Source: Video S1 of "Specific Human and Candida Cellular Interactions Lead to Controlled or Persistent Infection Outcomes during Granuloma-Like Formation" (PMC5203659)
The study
The authors mix blood immune cells from healthy human donors with clinical isolates of eight Candida species and follow the cocultures for up to 6 days, by microscopy, fungal colony counts, flow cytometry and cytokine assays.

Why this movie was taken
It is part of the time-lapse imaging of live cocultures. Human leukocytes (the methods say peripheral blood mononuclear cells) were infected with Candida albicans blastoconidia (yeast cells) carrying an ACT1-GFP reporter. Single panel: grey is transmitted light, green is fungal GFP. The legend gives a cell-to-yeast ratio of 2000:1, the methods 200:1 for filming. Stated imaging is every 10 min over 72 h. A printed clock reads 00:00 in the first frame and 09:30 in the last; its units are not stated, it may restart after 24 h, and it does not obviously fit 403 frames at 10 min. No scale bar is visible in the frames shown.

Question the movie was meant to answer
How do human immune cells and C. albicans behave towards each other over time in coculture?

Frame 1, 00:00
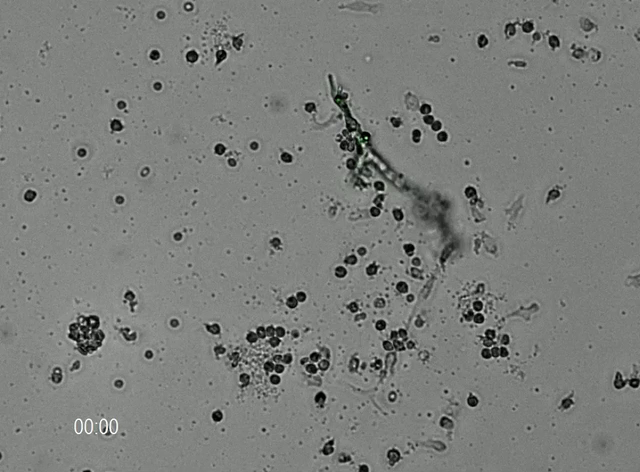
This coculture sets human blood mononuclear cells against *Candida albicans*, a yeast that can switch to invasive hyphae. The leukocytes should be mostly lymphocytes, with a minority of monocytes that stick to the dish, spread and become phagocytes. In other work, monocytes recognise fungal wall sugars through receptors such as dectin-1, engulf yeast and release cytokines that recruit and activate other cells, while hyphae can outgrow or pierce the phagocyte. ACT1-GFP marks fungal cells that are expressing, or still hold, the reporter. With leukocytes in vast excess, the film asks whether they contain the fungus or it escapes.

The leukocytes now greatly outnumber visible fungus. Small round cells, probably mainly lymphocytes, lie singly or in clusters, and paler, flattened or elongated cells are probably adherent monocytes. That spreading suggests 00:00 is not the moment of plating. Granular patches among some clusters may be platelets or cell remains.

GFP is confined to a few points along one long strand, with leukocytes gathered against it. Some fungus is therefore probably already in contact with immune cells. The strand is about as wide as a leukocyte, too thick for a single hypha, so it may be a cell-coated hyphal bundle or a fibre. A still cannot show uptake, killing or recruitment.

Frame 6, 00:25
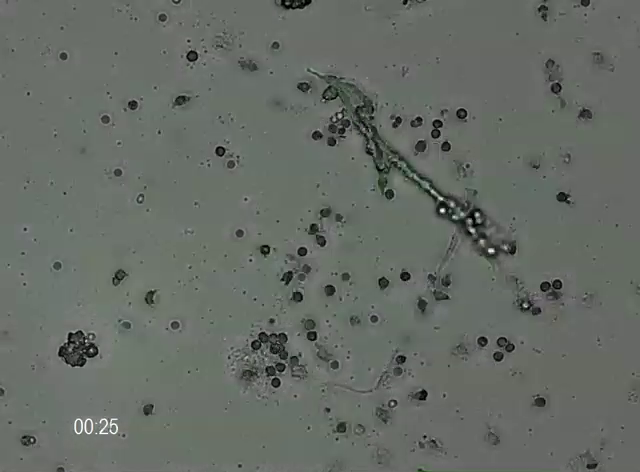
The fungus now looks filamentous: GFP traces thin lines along the upper strand and into a side branch, so this part is probably a hyphal bundle, and the fibre reading is weaker there. The far part carries little GFP and could still be a fibre or cell-coated material. The fungus shows no clear lengthening, and its fluctuating GFP follows changes in background and focus, so it gives no evidence of induction or killing.

The strand swings about its upper end, probably because that end is anchored while the rest floats above the dish floor. Round, refractile cells ride on the free end, probably leukocytes held out of focus. Fluid flow or pulling by attached cells could move it.

A small group of leukocytes stays against the GFP-bearing part, consistent with adhesion to fungal wall, while several loose groups elsewhere disperse or rearrange. Such reshuffling suggests motile cells, though drift may contribute. The compact cluster far from the fungus stays together. No engulfment is visible; hyphae this long would be hard for one monocyte to ingest.

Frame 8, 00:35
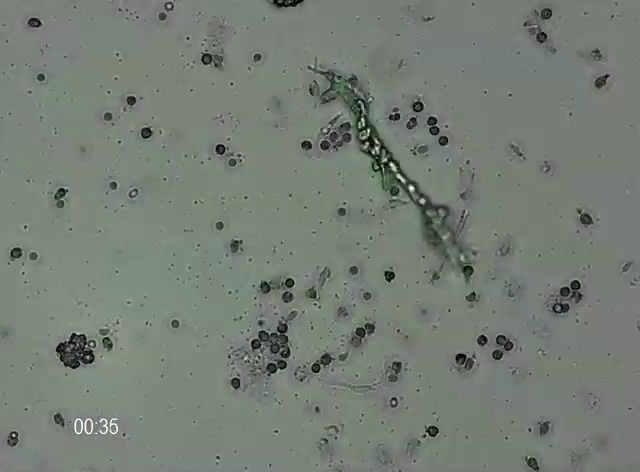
The leukocytes are crawling, and drift now looks a weaker explanation for their reshuffling. Several round cells, including those in the compact cluster, hold their places while neighbours shift by several cell widths and loose groups break up and re-form. Some cells are tapered, a shape typical of polarised, migrating leukocytes. Their movement shows no common direction toward the fungus, so it looks like searching or brief cell-to-cell contact rather than clear chemotaxis.

At the fungus, contact lasts but uptake is not seen. One round leukocyte stays at the tip of the GFP-bearing side branch, and a small group remains beside the upper strand, consistent with adhesion to fungal wall.

The strand keeps swinging about its anchored end. Bright beads now line much of its shaft; they could be attached leukocytes or lateral yeast cells, and the strand's tilt through focus may simply have revealed them. GFP looks stronger along the hyphae, but the background rises too, so neither growth nor induction is established.

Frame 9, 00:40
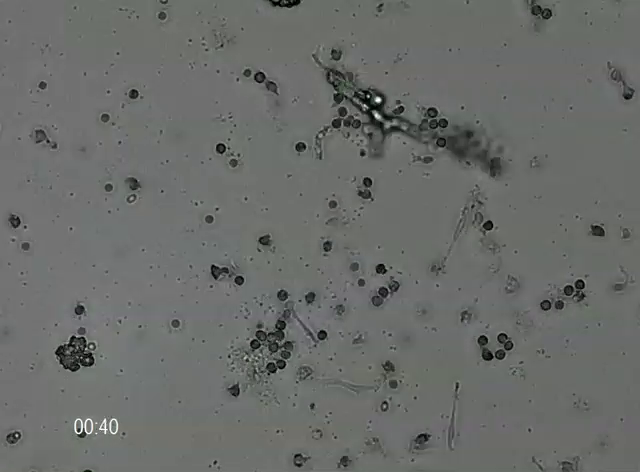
The hyphal bundle is still pliant and anchored only at its upper end: its free part swings sideways, bends near the middle and looks shorter as it blurs out of the focal plane. That is probably tilting by fluid flow or cell pulling, not fungal shrinkage. GFP nearly disappears along it, but the background drops too and much of the bundle is defocused, so this is not evidence of killing.

Leukocytes under the displaced bundle stay sharp while it is blurred, so they probably lie below it, and their overlap is not adhesion. A few cells still sit beside the anchored upper part, but the leukocyte at the side-branch tip can no longer be identified there, so my earlier claim of lasting contact was too strong for that cell.

Elsewhere, round cells again rearrange while the compact cluster and granular patch stay put. Several very elongated cells, two newly evident, fit adherent monocytes stretching as they crawl. No uptake is visible.

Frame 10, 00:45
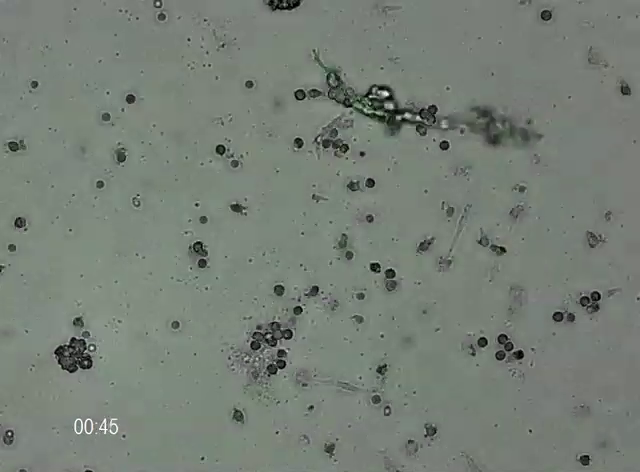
The hyphal bundle has swung on in the same direction as at 00:40, still pivoting on its anchored end and bending along its shaft, and its apparent length partly recovers, which supports passive tilting over shrinkage. GFP returns along the hyphae near the anchor, so its loss at 00:40 did not mean death there. Faint GFP also appears in the blurred far part, weakening the fibre reading for that end, although the background has risen too.

Several leukocytes now crowd the anchored part, with two more beside it. This fits crawling cells meeting and sticking to fungal wall, but one interval cannot separate recruitment from chance. Farther along, a small group stays sharp and nearly in place while the shaft swings across it, so these cells probably sit on the dish floor rather than hold the fungus.

Two of the very elongated cells are no longer seen in that form, while two others persist. If they are monocytes, they probably retracted or crawled away, so that stretching is not always stable spreading. The compact cluster stays put, and no uptake is visible.

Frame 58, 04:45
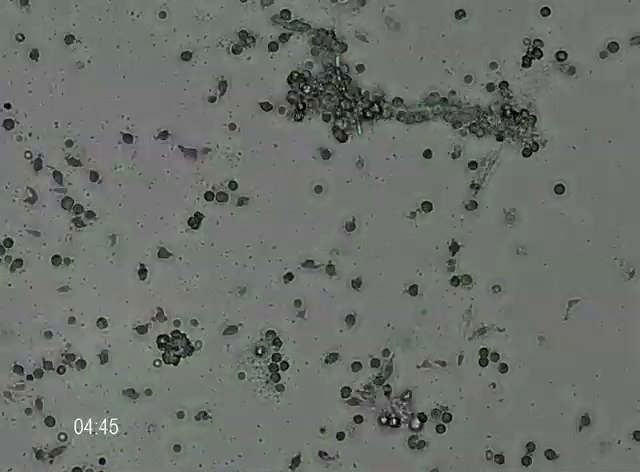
The leukocytes are building a dense, lasting coat around the *Candida*. They gather first along the bundle's middle and far end, then pile up around its anchored part, until both ends are thick aggregates joined by a cell-lined shaft. More leukocytes have entered or settled across the field, but crowding on the fungus far exceeds that around it, which now favours recruitment or selective retention over chance. Wall recognition by monocytes, with chemokines and cell-to-cell adhesion holding later arrivals, probably drives this.

A bright GFP hypha at the far end shows that end is fungal, not fibre. Its bare stretch stays about two and a half leukocyte widths long from 00:55 to 01:55, then shrinks to about half a width by 03:10 as cells advance over it. A second bare hypha, at the anchored end, also barely lengthens before cells coat it by about 02:55. Growth had therefore slowed or stopped while these tips were still exposed, so covering alone did not stop them; attack elsewhere on the bundle or culture conditions could. GFP-positive filaments later project from the flank, possibly branches, but the bundle has not clearly grown outward. Growth inside the coat would be hidden. GFP fades to short segments, and covering cells could explain that without killing.

The bundle has stopped swinging, probably loaded or tethered by cells. The compact cluster, long stationary, finally shifts position, so it was not permanently attached.

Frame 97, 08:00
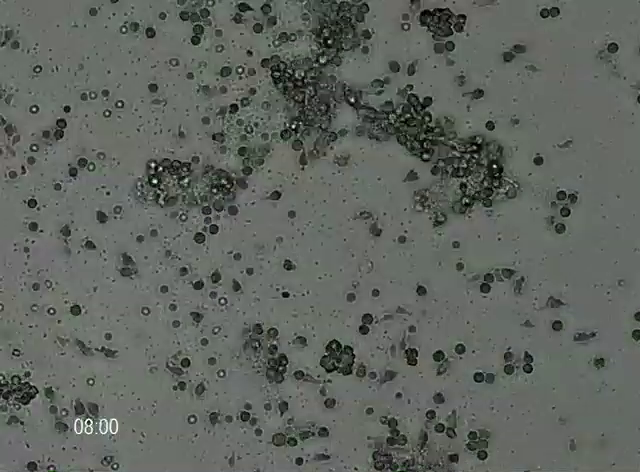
The leukocytes are pulling their coat of the *Candida* into large clumps rather than an even sleeve. Around 06:20–06:55 cells pile up at two or three sites and leave stretches of GFP-positive hypha bare between them; by 07:30 most of that shaft is covered again. Cells also collect on a pale strand beside the smaller aggregate and merge with it, while another arm of the larger aggregate becomes a thick cell column.

The hyphal bundle bends slowly, so it is not fixed, correcting my suggestion that it had been immobilised. Adherent cells may be pulling on it, though drift is possible.

A hypha running through the larger aggregate pokes a short tip from its flank and brightens by 05:50 but hardly lengthens, then disappears from view after about 06:05. A GFP-positive rod shows again on that aggregate at 07:30–07:40. Reporter-holding hypha thus persists there and is hidden and re-exposed as cells shift, so GFP loss in this coat is not a sign of death. This fits containment but does not show killing.

A loose, granular leukocyte aggregate enters the field and approaches the anchored end of the coated fungus, and the compact cluster moves past the nearly stationary granular patch. Whole clusters therefore travel, by drift or collective crawling, so aggregates may grow by merging as well as by single-cell arrival.

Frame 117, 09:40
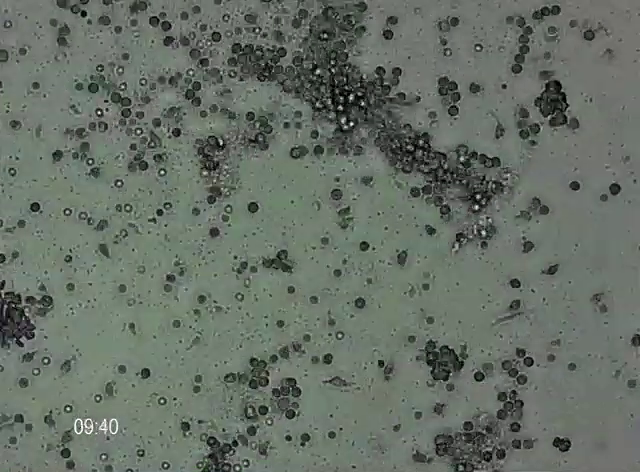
The leukocytes are closing gaps in their coat and joining its clumps into one sleeve. The narrow shaft between the two large aggregates is mostly covered by 08:50, as the anchored aggregate's lower lobe shifts toward it and more cells pack along it. Cell-to-cell adhesion and pulling probably consolidate the clumps. The short hypha-like rods at the far tip disappear after about 08:20, and little distinct GFP remains by 09:40; covering, focus or fungal damage could explain this. No hypha visibly breaks out, consistent with containment, though not proof of killing.

The process is not uniform: the loose side aggregate that approached by 08:00 does not join the coat but loosens and loses cells, leaving granular material that may be debris or platelets.

A compact cluster travelling past the anchored end also goes by without joining, which weakens my suggestion that such clusters feed the coat by merging. It and two other compact clusters move broadly the same way while a small loose group stays nearly still. That favours fluid drift of weakly attached clusters over guided migration.

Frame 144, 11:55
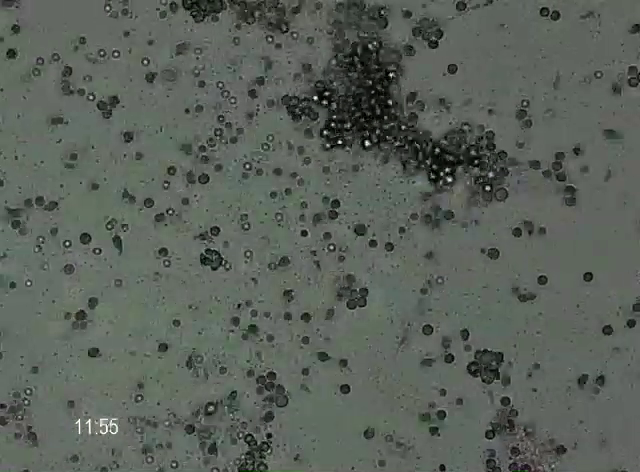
The leukocytes are drawing their coat into a shorter, denser mass, probably by pulling on one another and on the flexible hyphae inside. In other work, macrophages, including human monocyte-derived ones, fold hyphae by force (PMC8053999); single-cell folding is not resolved here. The side arm folds in by 10:25. The loose side aggregate then closes on the larger body and mostly merges or disperses by 11:10, and the far end's hooked extension shrinks afterwards. Tilting of the bundle could account for some of the shortening.

Consolidation is not steady. The sleeve I described at 09:40 separates into two thick bodies joined by a thin neck at 11:30, then the neck thickens and the bodies close up by 11:55. Cells evidently remain mobile within the coat.

At 10:00 a bright GFP segment shows in the shaft, so reporter-positive *Candida* persisted beneath the cells. The loose side aggregate shows no GFP above background, so nothing suggests that fungus seeded it. The segment appears in that one, cleanly recorded frame only; compression may hide faint GFP in its neighbours, and thicker cover or defocus could hide it later. No hypha emerges, which fits continued containment; viability remains unknown.

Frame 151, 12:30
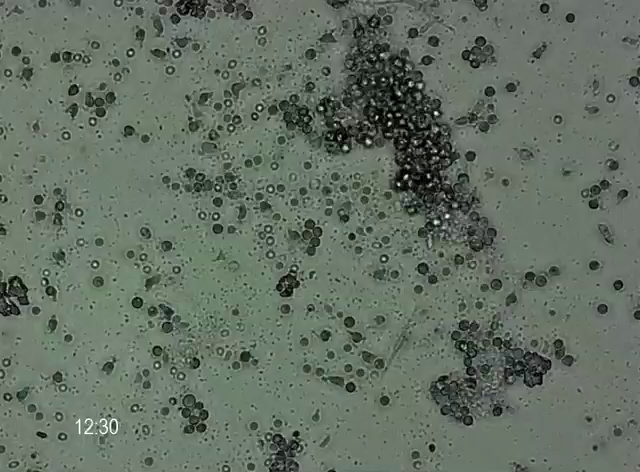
The leukocytes are remodelling their coat again, from two lobes into one tapering column. The neck is still narrow at 12:00. The outer body then swings into line with the anchored one, and by 12:10 packed cells bridge them. The flexible hyphae inside probably realign as cells pull and re-adhere, though flow could swing the whole bundle. By 12:30 the far tip is looser and granular, perhaps from cell loss or debris.

Two compact clusters keep travelling steadily the same way, but at least two loose groups of round cells move roughly the opposite way. One common flow cannot explain both, so my drift explanation may hold only for the compact clusters; the loose groups may be crawling. One compact cluster meets a granular, cell-bearing mass by 12:30, suggesting that aggregates can join on contact.

The 12:30 picture is as crisp as the one at 10:00, yet the coat shows no GFP above background. The last visible reporter is therefore now covered, out of focus, dimmed or lost. Thin filaments show near the anchored end and, separately, on the open floor in that crisper view. They lack distinct GFP and could be dim hyphae or fibres that were already there, so escape is not established.

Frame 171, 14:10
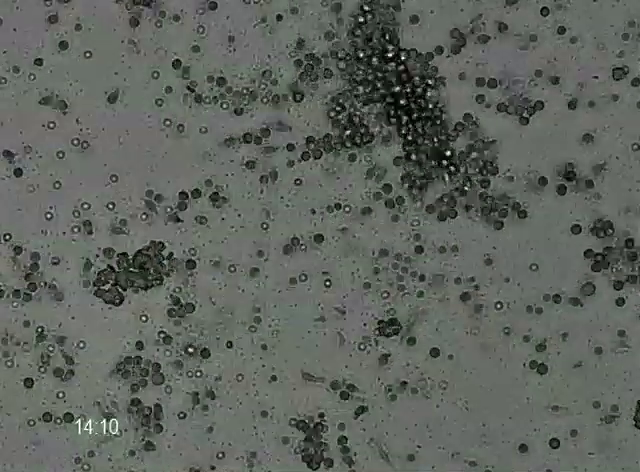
The leukocytes keep the *Candida* coated, but the coat exchanges cells and passing aggregates do not necessarily stay. The granular, cell-bearing mass moves up to the coat's loose far tip and by 13:20–13:35 forms a continuous chain with it. By 13:55 the chain has parted and most of the mass has moved on. Adhesion there was probably too weak to resist flow or cell pulling, though some cells may have transferred. The compact cluster touching that mass at 12:30 also separates by 13:05, so my suggestion that they were joining was wrong.

A large compact aggregate enters on the opposite side and gathers or passes round cells. It stands upright through 13:55, then turns by about a right angle by 14:05 while keeping roughly the same length and lobes. It moves as one cohesive body rather than by stretching and folding, so its units are tightly bound. A fungal core could hold them, but no GFP filament supports that.

The main coat's dense core persists while its tip and side lobe loosen and refill. No hypha emerges. Distinct GFP is still absent, but cell cover and a dimmer background leave fungal survival unresolved.

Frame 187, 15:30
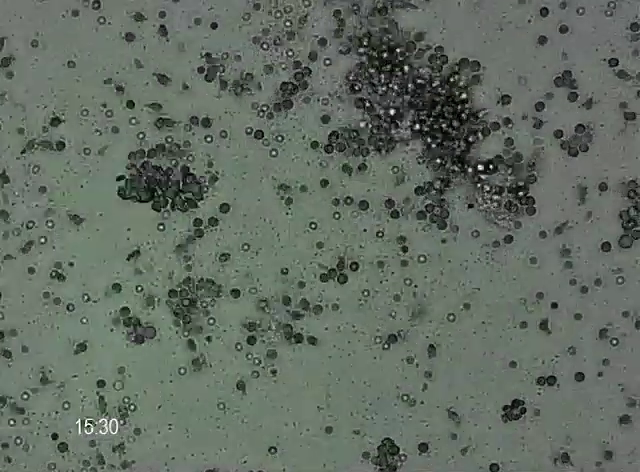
The leukocytes still hold together around the *Candida*, but their coat is loosening and spreading. Its narrow core broadens from 14:35, the long side arm breaks up or retracts, and by 14:50–15:06 the far tip has become a granular patch with few intact cells, which persists. Cells have probably left or died there, leaving debris or platelets. No hypha clearly breaks out, and no distinct GFP appears above the rising background, so fungal viability remains unresolved.

The large compact aggregate turns almost as one body, keeping its lobes while loose cells come and go along one side. That fits strong adhesion among its core cells; a fungal core remains a guess. It moves away from the coat until about 15:06, then reverses sharply by 15:30. The small compact clusters and a loose group shift the same way late on, while the coat stays put. This suggests changing fluid flow rather than attraction to the fungus, and weakens my 12:30 distinction between drifting compact clusters and crawling loose groups.

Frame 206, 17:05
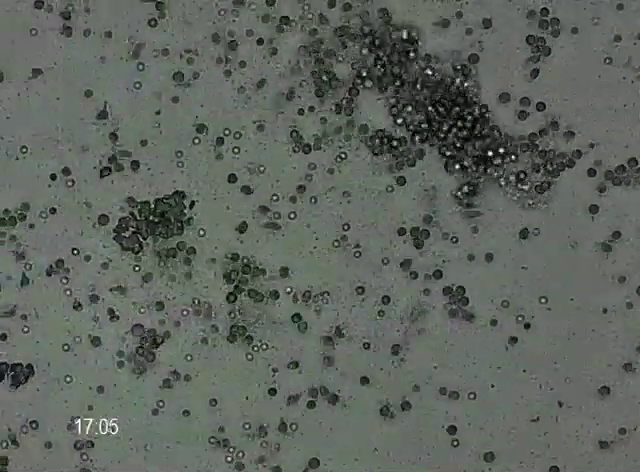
The leukocytes are tightening the *Candida* coat again, which makes the loosening at 15:30 look like one phase of remodelling. The two broad lobes draw into a denser diagonal column between 16:00 and 16:50, and a cell-poor pocket opens beside it, leaving a curved side lobe. Cells are probably pulling inward on their neighbours and on the hyphae within. Round cells persist around the granular far tip, so that region still holds leukocytes. No hypha emerges and no distinct GFP is visible, so survival beneath the coat remains unresolved.

The separate large aggregate trails a tail of round cells by 16:00, mostly sheds it by 16:35, then has loose cells beneath it again. Its tightly bound core stays intact throughout, suggesting a cohesive centre with a weakly attached periphery.

After 16:20 this aggregate backs away from the coat while a small compact cluster leaves in nearly the opposite direction. A single shared flow, which I favoured at 15:30, therefore cannot explain both; local currents or collective crawling may contribute.

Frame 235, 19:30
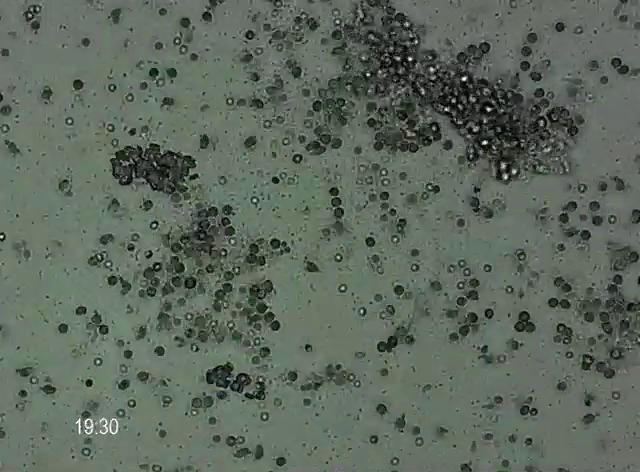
The leukocytes keep the *Candida* coat in a tight core with a loose flank that fills and empties. By 18:20–18:40 round cells refill much of the cell-poor pocket beside the column, and by 19:30 the core is narrow again, with the flank thinned to scattered cells. The pocket at 17:05 was therefore temporary. Core cells are probably held by fungal wall and by each other, while flank cells adhere only weakly. The granular far tip persists, no hypha emerges, and no GFP filament is distinguishable, so survival remains unresolved.

The separate large aggregate turns upright by 18:40, then swings back, keeping its packed cells together. A small compact cluster enters, nearly touches it at 18:20, and probably passes through the loose cells below, lying apart by 19:30. Proximity again does not lead to fusion, so compact clusters may expose little free adhesive surface. Meanwhile round cells gather into a broad, loose group between them; crawling or local flow could do this, and contact signalling is only a possibility.

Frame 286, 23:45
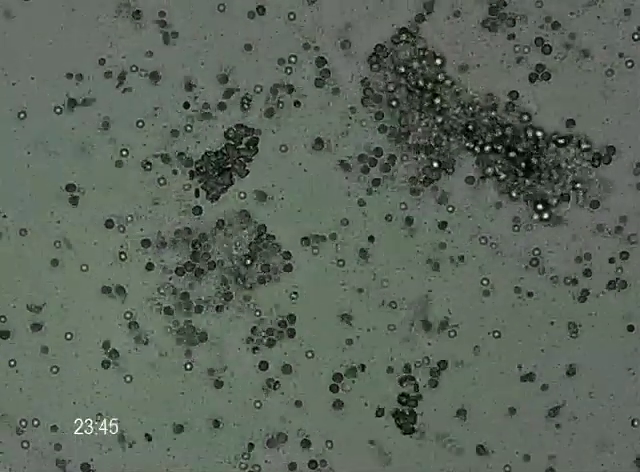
The leukocytes in the loose group between the compact aggregates are staying together as a lasting assembly, so it is more cohesive than I implied at 19:30. They line up at 20:10 into a chain from the large aggregate almost to the small compact cluster, split into subgroups around granular material by 20:55, and regroup repeatedly, ending as one rounded patch. Weak cell-to-cell adhesion or a shared sticky substrate of debris, platelets or hidden fungus could retain them while they crawl.

The large aggregate comes up against this group by 21:00 and stays touching or within about a cell width of it for some two hours, rocking upright as it does so. By 23:10 it has parted again, its packed core intact. Even this long contact does not become fusion, so its surface probably offers little that these round cells grip. The small cluster probably shifts rapidly sideways after 23:00 while the large one hardly travels, arguing against one shared flow.

Around the *Candida*, the coat's flank refills and broadens by 21:40, spreads at 23:00, then partly draws back, continuing its remodelling. No hypha emerges and no distinct GFP filament is visible; survival remains unresolved.

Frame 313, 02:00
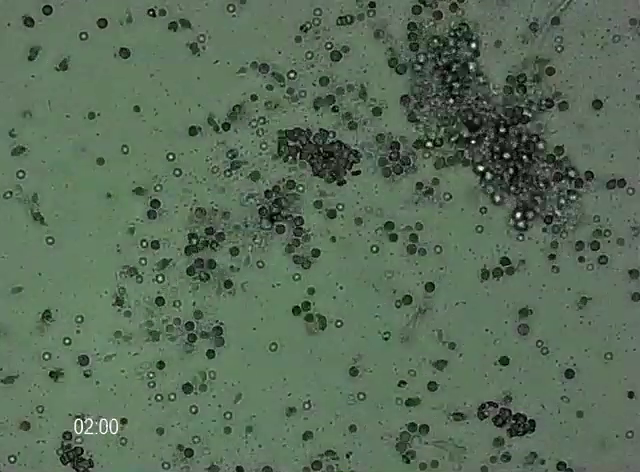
The leukocytes in the loose group lose their cohesion as the clock passes midnight to 26 h. Their patch hollows around granular material within the first half hour, then opens into a ragged chain of small groups by 02:00, so it was less lasting than I concluded at 23:45. Weak adhesion to neighbours or debris probably let cells crawl or drift away.

The large aggregate rocks as a unit and closes on the *Candida* coat. Round cells fill the space between them from 01:15, and at 01:50 the aggregate lies against the coat's loose flank. Five minutes later it has turned and backed off, so contact with the coat does not bind it. The small compact cluster travels the same way by about six cell widths until about 01:05, when most of the approach is made, while a filament on the floor stays put. Shared flow therefore explains the approach at least as well as attraction to fungus.

The coat sheds much of its flank and narrows by 02:00, again keeping its core. A long, pale filament appears beside it by 01:40. It lacks distinct GFP and could be a dim hypha or a fibre, so escape and fungal survival remain unresolved.

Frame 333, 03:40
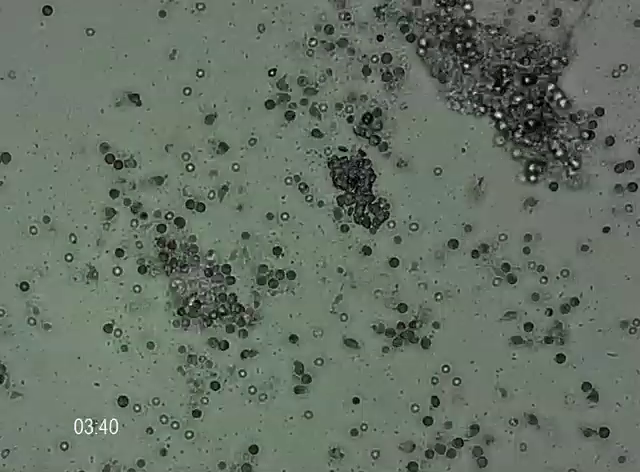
The leukocytes in the loose group re-form a cohesive assembly, so the dispersal I described at 02:00 was reversible. They gather around granular material by 02:35, pack into a column by 02:50 and contract into a compact patch by 03:25, then open slightly around a granular centre. Repeated assembly there suggests weak adhesion to neighbours or a shared sticky substrate, though local flow could also collect cells.

Round cells string out into a bridge between the large aggregate and this group at 02:35–02:40, but the bridge has parted by 02:45. The aggregate itself keeps its packed body, turns upright by 03:00 and stays clear of the *Candida* coat. Its earlier contact there led to neither attachment nor fusion. The coat's granular lobe, facing the aggregate, disappears within five minutes, by 03:40, as the coat broadens; that is probably folding or tilting, too quick for clearance of so much material.

The pale filament beside the coat bends but does not clearly extend. At 03:30 it runs more than ten leukocyte widths, out of the field. A few round cells gather by 03:40 where the floor filament had persisted, perhaps sticking to it. Without distinct GFP, neither fungal identity nor escape is established.

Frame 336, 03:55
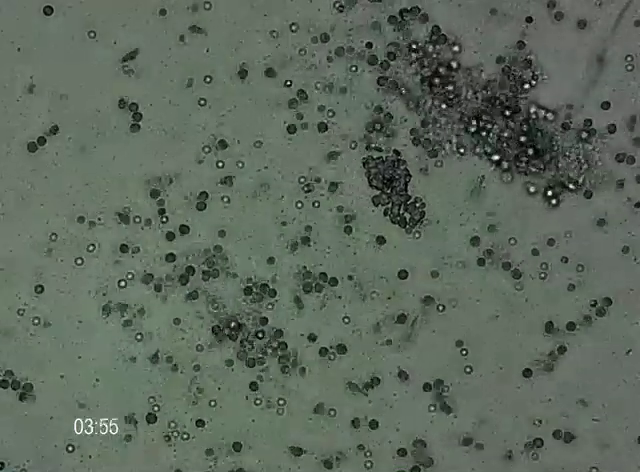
The leukocytes loosen their hold on one another again in both assemblies. The re-formed loose group hollows and breaks into scattered cells between 03:45 and 03:55, keeping only a small knot around granular material. Its cohesion therefore fails within minutes, which fits weak, reversible contacts better than firm adhesion.

The *Candida* coat broadens toward the large aggregate after 03:45, exposing granular material between its round cells. The hyphae inside may have tilted, or cells may have slid apart. The aggregate shifts toward the coat as a unit. A row of round cells briefly spans the gap at 03:50 but has parted by 03:55, so approach again does not become fusion.

Round cells leave the site of the floor filament, and thin pale strands show there again, so their gathering at 03:40 was brief contact rather than lasting attachment. The long filament beside the coat is separated from it and looks longer, but the coat's shift may have uncovered it. Without distinct GFP, hyphal growth or escape is not established.

